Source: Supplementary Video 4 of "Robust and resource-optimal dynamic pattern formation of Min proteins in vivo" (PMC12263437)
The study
The authors engineered Escherichia coli (MG1655 background) so that the levels of the division-regulating proteins MinD and MinE can be raised or lowered. They film MinD at many combinations of the two levels, in fast and slow growth, and compare its behaviour with reaction–diffusion models.

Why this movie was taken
It is the example for the condition in which MinE is in large excess over MinD. MinD carries an N-terminal fusion to the green fluorescent protein msfGFP, so green shows where MinD is; MinE is not labelled with a fluorescent fusion. Left panel: greyscale transmitted light (appears to be phase contrast), showing cell shape. Right panel: GFP-MinD fluorescence of the same field. Live cells on an agarose pad, 37 °C; one image about every 2 s, printed clock 00:00 to 00:50 (min:s). Scale bars 2 µm. The exact strain, inducer dose and growth medium are not stated for this movie. The title at the top was printed by the authors.

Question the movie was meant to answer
At this MinE-to-MinD ratio, what do the cells look like, and how is GFP-MinD distributed in them over time?

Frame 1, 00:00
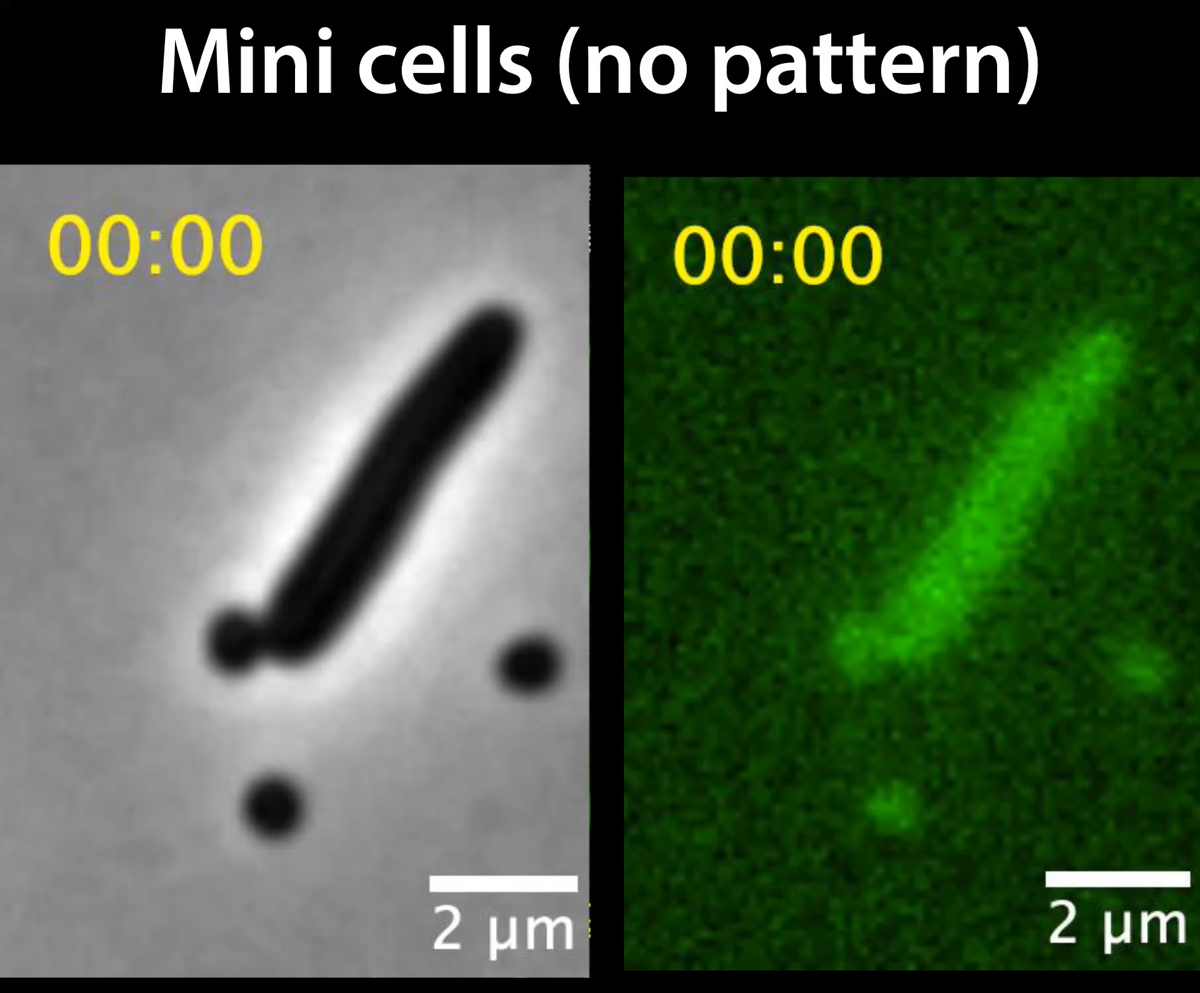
In *E. coli*, the Min system keeps the division ring away from the poles. MinD-ATP dimerises and binds the inner membrane, carrying MinC, which blocks FtsZ assembly. MinE binds membrane-bound MinD and triggers ATP hydrolysis, releasing MinD to the cytoplasm, where it must exchange nucleotide before rebinding. In wild-type cells this cycle sends MinD from pole to pole in tens of seconds, so time-averaged MinC inhibition is lowest at midcell. Here MinE greatly outnumbers MinD, and the movie asks whether MinD can still build a membrane zone at all.

At this first time point, GFP-MinD fills the rod, about 5.5–6 µm long, without a polar cap, a midcell gap or a clear membrane outline. That suggests MinD is mostly cytoplasmic, probably because MinE strips it off faster than it can accumulate, though one frame cannot exclude a moment between oscillation phases. Division has evidently already gone wrong: three spheres about 0.8 µm across lie near the rod, one against its pole, matching minicells, the usually chromosome-free products of polar division. Whether the touching one is still connected is unclear. They contain GFP-MinD too; the two separate ones look dimmer, probably because they are small.

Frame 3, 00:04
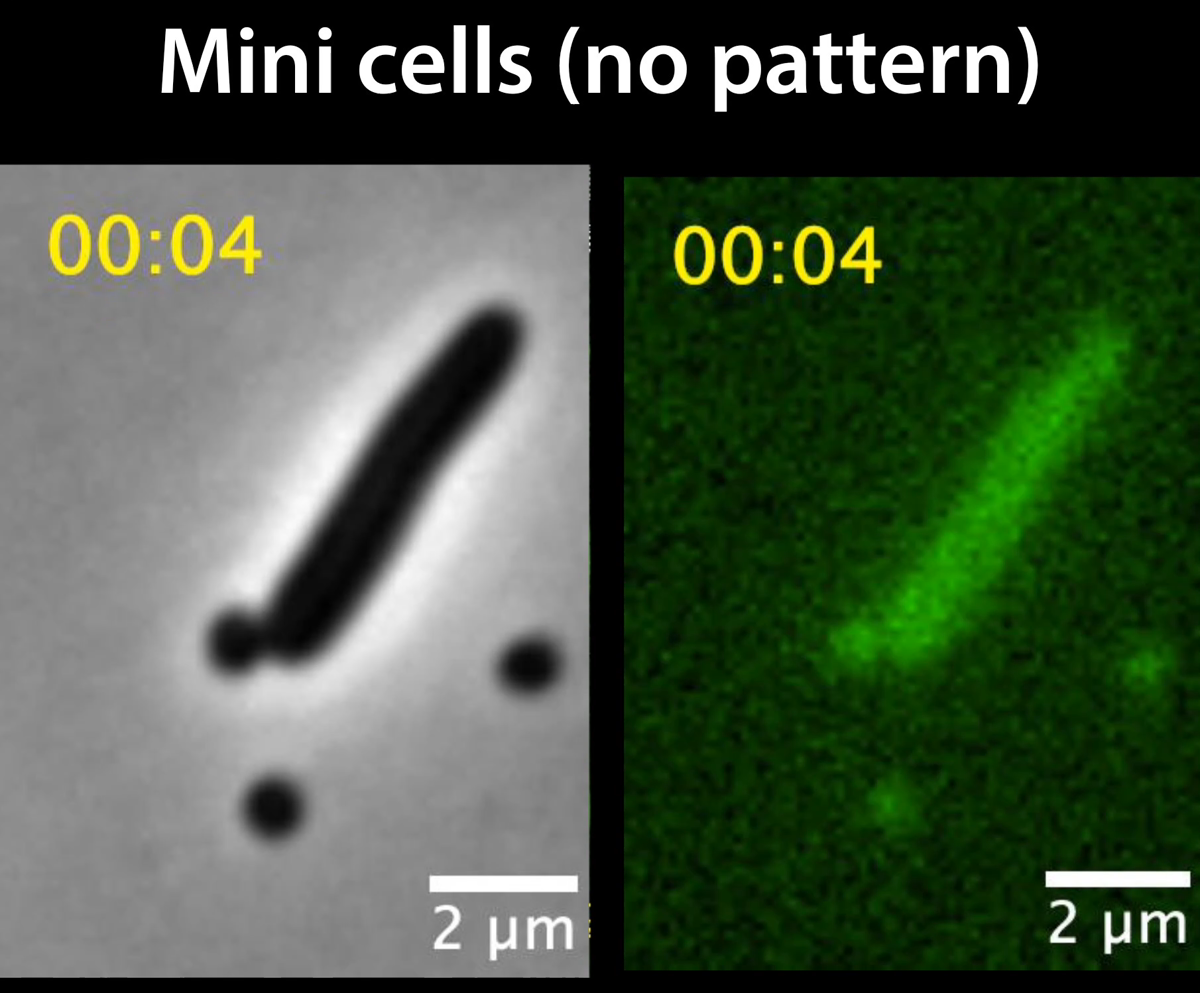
MinD still builds no membrane zone. Over these 4 s GFP-MinD stays spread along the whole rod, with no cap growing at either pole and no region emptying. The pole away from the attached minicell looks slightly fainter at 00:02, but it is level with the rest again now and the difference was close to the frame-to-frame noise, so I would not call it MinD leaving that pole.

Cytoplasmic MinD diffusion was put at about 16 µm²/s in a model that took its value from earlier measurements (PMC11613459), fast enough to mix along a cell this long in roughly a second. A lasting gradient therefore needs MinD held on the membrane, and excess MinE probably keeps that residence too short. Four seconds is only a small part of a typical oscillation, so a slow cycle is not excluded.

The rod and minicells keep their shapes, as expected on this timescale. The overall dimming is stronger in the background than in the rod, so bleaching or illumination explains it better than MinD loss.

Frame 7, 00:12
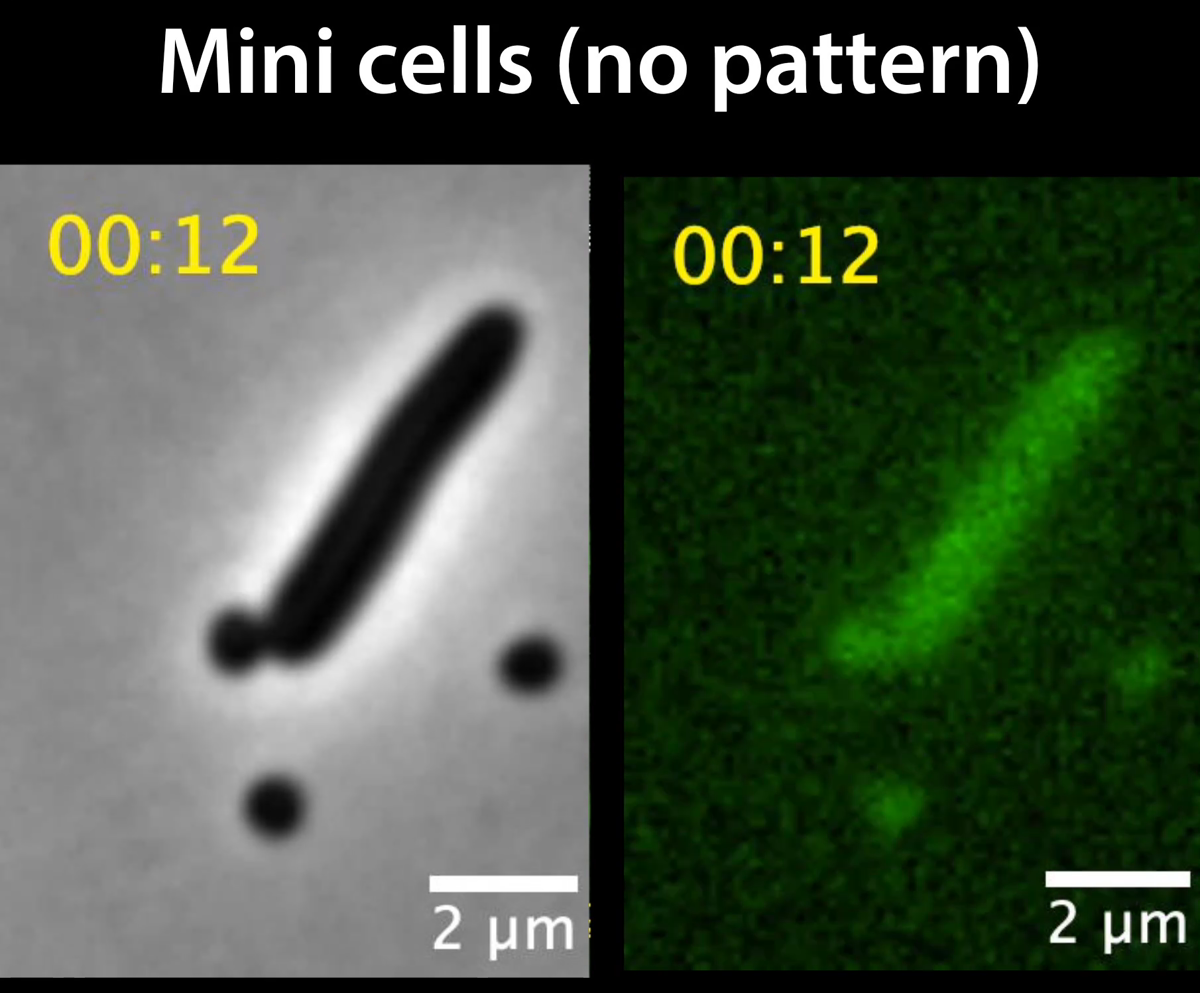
GFP-MinD remains evenly spread through the rod, so excess MinE is probably still returning it to the cytoplasm before it can build a zone at either pole. Over these 8 s neither cell half brightens while the other empties, and the pole away from the minicell stays level with the rest of the rod.

In the study's own movie labelled wild-type oscillation, a full cycle takes about 32 s, so a pole switch needs about 16 s and the 12 s seen so far need not include one. However, those cells usually hold a plainly lopsided MinD distribution, with up to about twice as much in one half as in the other, whereas here the halves differ by only a few percent. A normal-strength oscillation is therefore already unlikely; a weak or very slow one remains possible.

Without a polar MinD zone, MinC is probably too weakly recruited to block FtsZ there, which would explain the minicells. The rod shows no new constriction. GFP-MinD seems more continuous into the touching minicell now, but this varies between frames, and blur across so narrow a gap cannot show a cytoplasmic connection.

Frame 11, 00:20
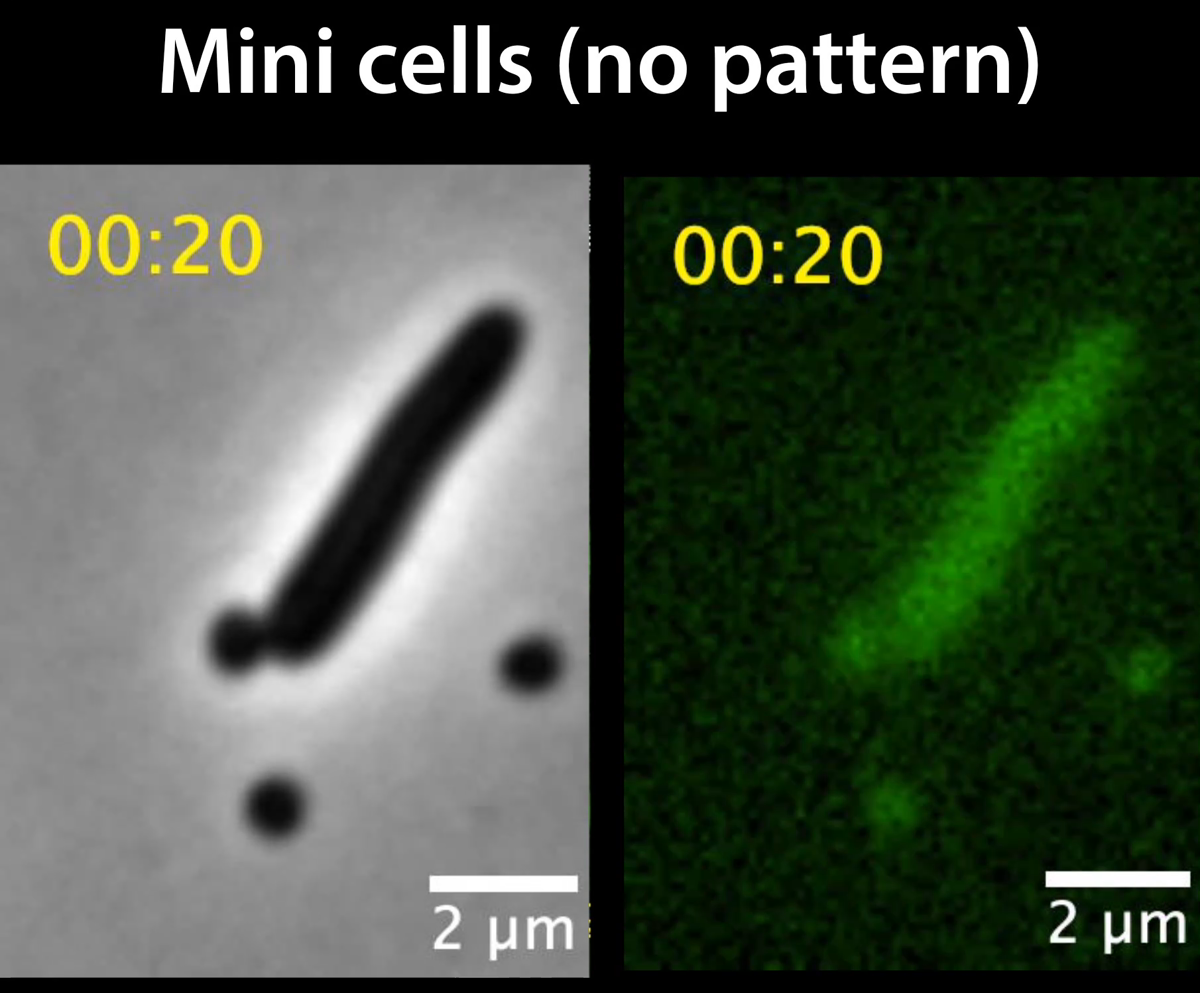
The Min system still makes no pattern: GFP-MinD has now stayed spread along the rod for 20 s without either half filling or emptying. That is longer than the roughly 16 s the study's wild-type cells need to move MinD from one pole to the other. The pole away from the minicell brightens by about a sixth at 00:14, but it is level again by 00:16 and the other end does not empty, so I do not read it as a pole switch.

Even MinD could also mean a uniform membrane coat, as when MinE is too scarce. However, the signal peaks along the rod's axis and falls smoothly to both sides, as a filled cylinder of this width should look and unlike a coat at the cell edge, which favours cytoplasmic MinD, although blur in so thin a cell limits that test. Minicells argue the same way: in other work, MinD and MinC all over the membrane block division everywhere and give filaments, whereas losing that inhibition frees the poles to divide.

A dip in GFP-MinD at the minicell junction shows at 00:16 and 00:18 but blurs again by 00:20, so whether the two share cytoplasm remains open.

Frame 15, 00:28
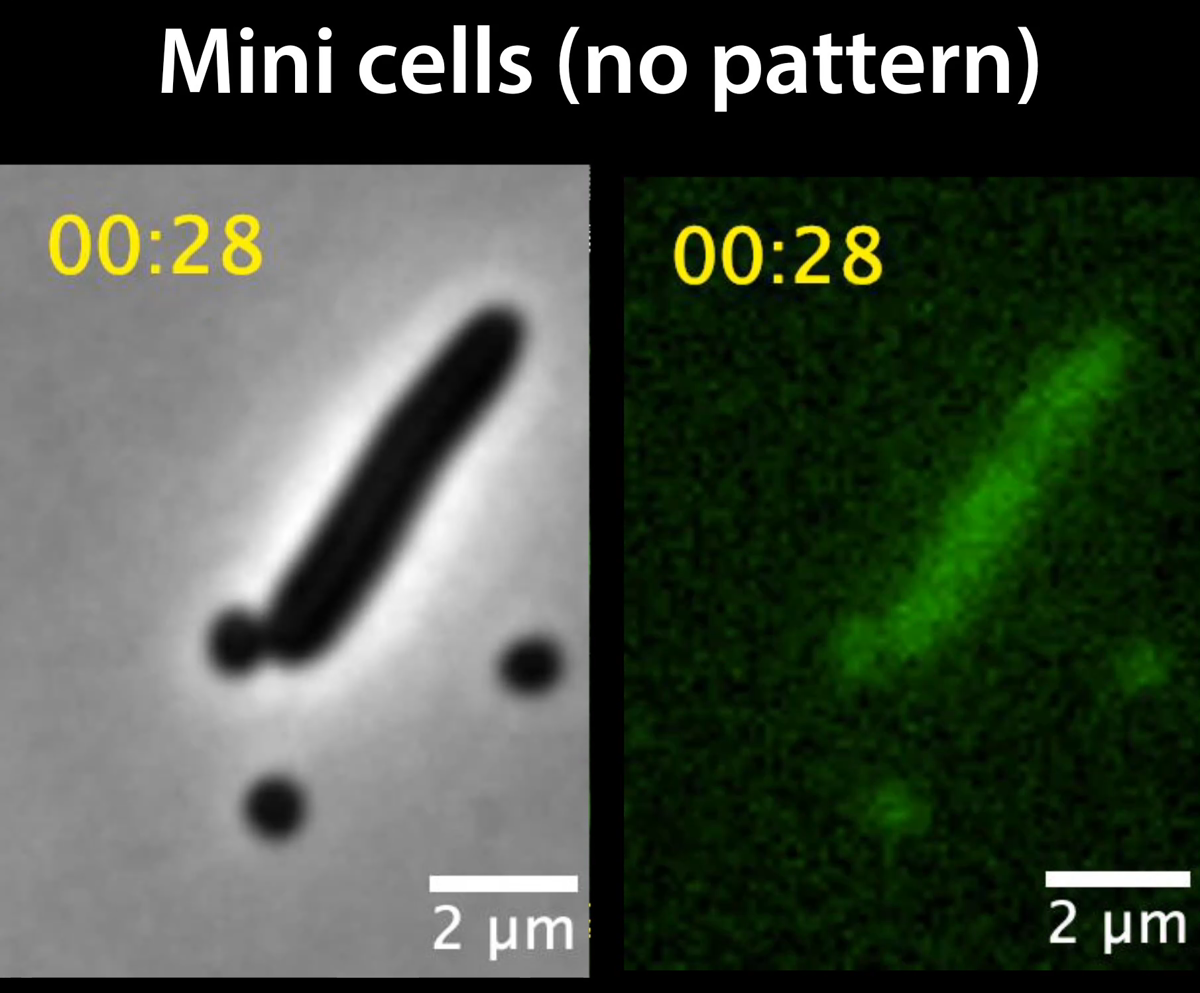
GFP-MinD is still unpatterned after 28 s, nearly one full cycle of the study's wild-type cells, so the loss of normal oscillation looks sustained. The main fluctuation is at the pole away from the minicell, which brightens from 00:22 to about a fifth above its average at 00:24, then fades towards level by 00:28. The minicell end does not empty to match, and the change is far smaller than a wild-type MinD cap. It could be a brief MinD accumulation that died out, a focus change at that end, or noise. The middle of the rod is slightly brighter at 00:28, also too weak to call a midcell zone.

Could MinD be cycling too fast to see at 2 s intervals? Probably not: each released MinD must exchange nucleotide, rebind and accumulate at the opposite pole, and in other work this takes many seconds. More likely, MinE removes membrane-bound MinD before it can recruit enough MinD to seed a zone.

GFP-MinD is usually lower where the touching minicell meets the rod, and the cell outlines show a narrow waist in the same place. That favours a real constriction or gap over noise, but still cannot show whether the cytoplasm is sealed.

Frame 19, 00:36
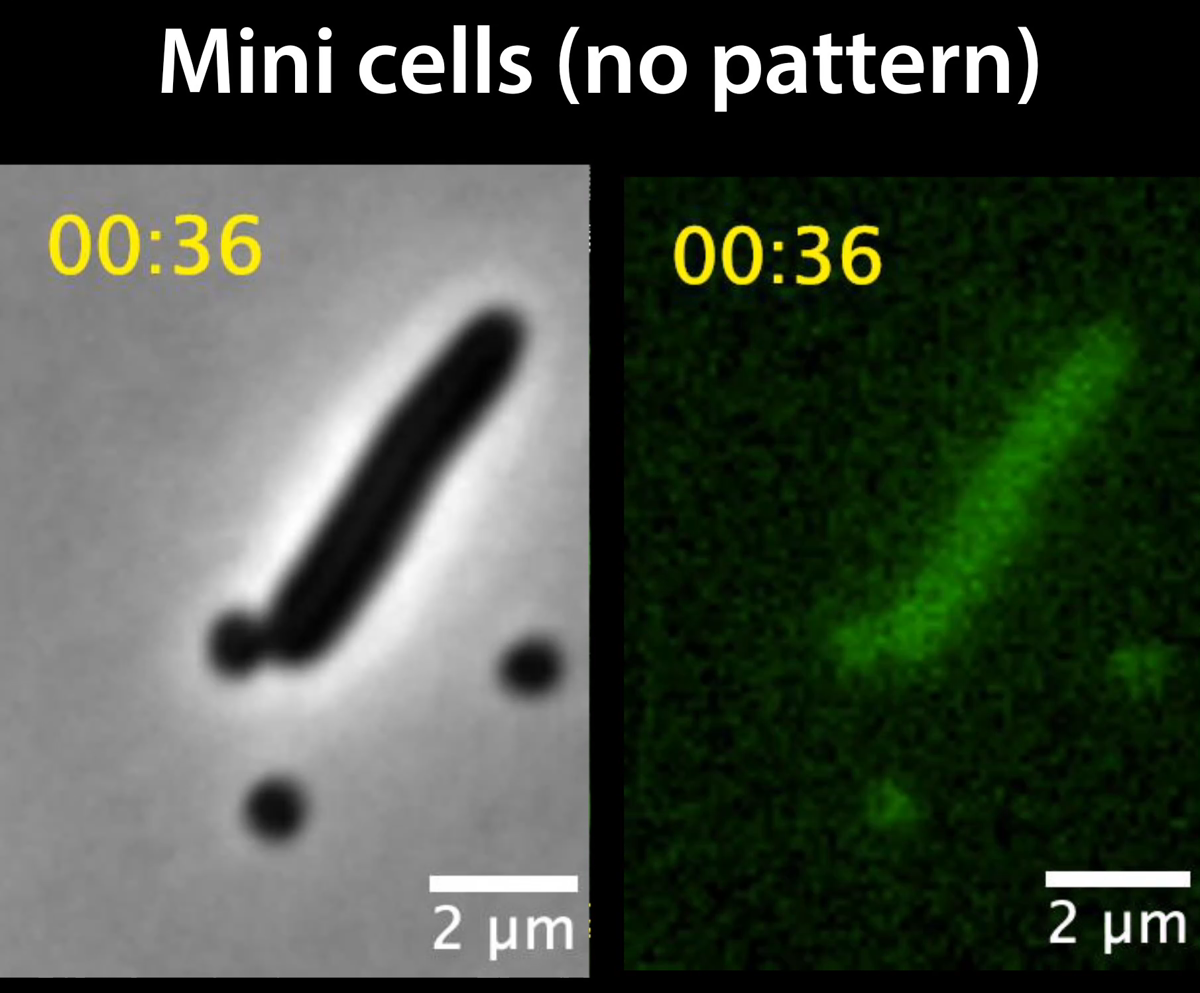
The Min system stays in its uniform state: at 36 s, slightly more than one cycle of the study's wild-type cells, GFP-MinD still fills the rod and no pole switch has occurred. The pole away from the minicell, brighter a few seconds ago, is level by 00:30, looks about a tenth fainter at 00:32 and recovers by 00:34, with no matching swing at the other end, so this is flicker rather than a pole switch.

In reaction–diffusion models of Min, a pattern starts when a small local excess of membrane MinD recruits more MinD faster than MinE removes it. The earlier brightening at that pole has decayed rather than grown or travelled, and no new one builds here, as expected if excess MinE damps such fluctuations and makes even MinD the stable state. Camera noise may account for the whole fluctuation, so this is only consistent with that idea.

GFP-MinD persists in all three minicells, and the touching one stays beside the pole, its junction again indistinct by 00:36. No new constriction appears; division normally takes minutes, so this interval cannot tell whether the rod is preparing another polar division.

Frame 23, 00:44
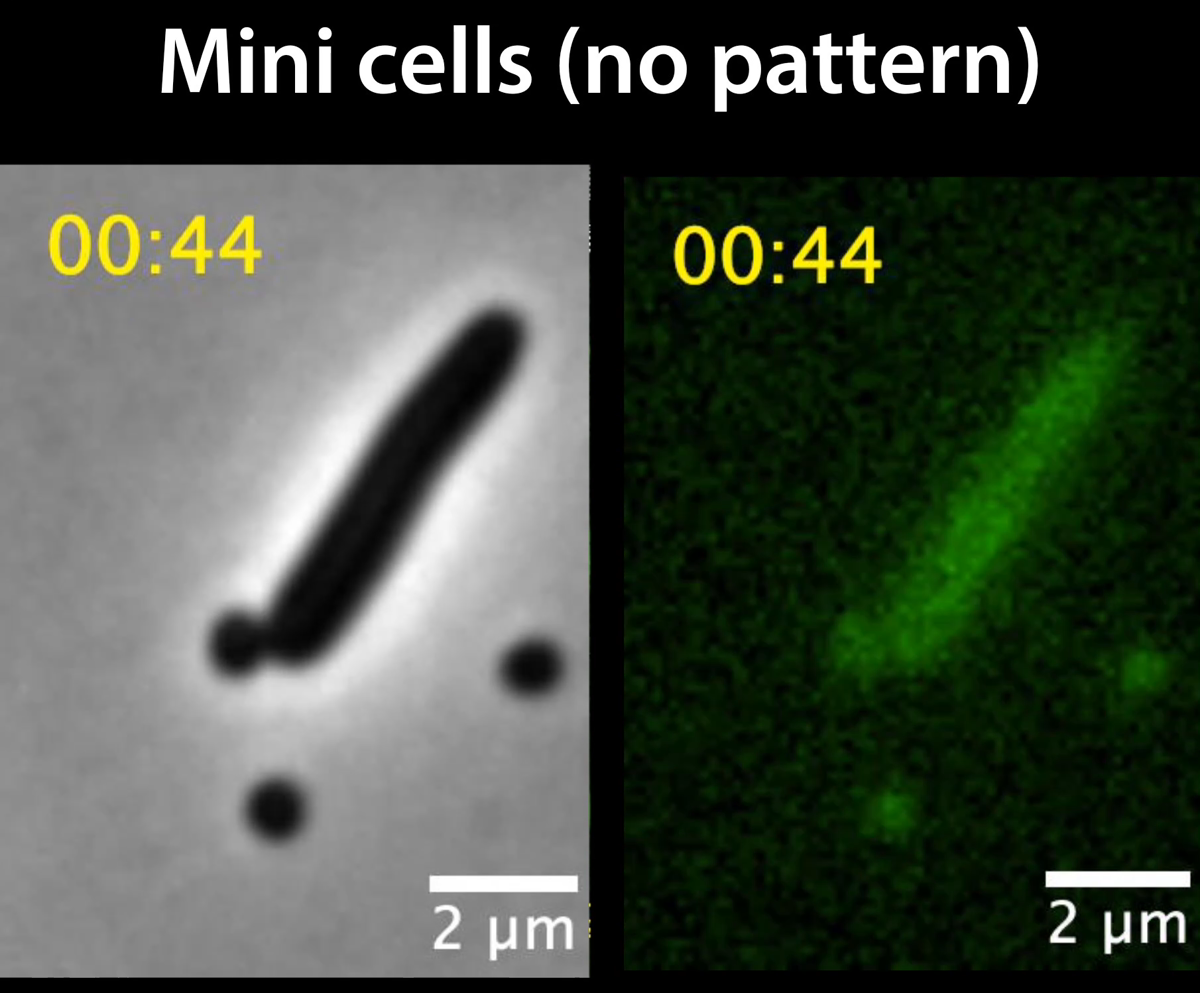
The Min system stays unpatterned: by 44 s, about 1.4 cycles of the study's wild-type cells, GFP-MinD still fills the rod and no MinD zone has formed. Both poles now stay level with the rest of the rod to within about a tenth.

A very slow oscillation, left open earlier, now looks less likely for another reason too. In other work, the period lengthens as MinD rises and shortens as MinE rises (simulations in PMC1484588, said there to match experiments; also PMC3854456), so excess MinE should speed the cycle or abolish it.

The movie alone cannot prove that MinE is the cause. MinD unable to bind ATP or the membrane would also look evenly cytoplasmic and let minicells form. The study's wild-type movie does show GFP-labelled MinD forming zones and oscillating, so the label itself probably does not prevent patterning, but only the same strain at a lower MinE dose would separate these explanations.

The rod and the three minicells keep their shapes, and the dip in GFP-MinD beside the touching minicell is clearest at 00:38 and 00:42, again fitting a narrow junction.

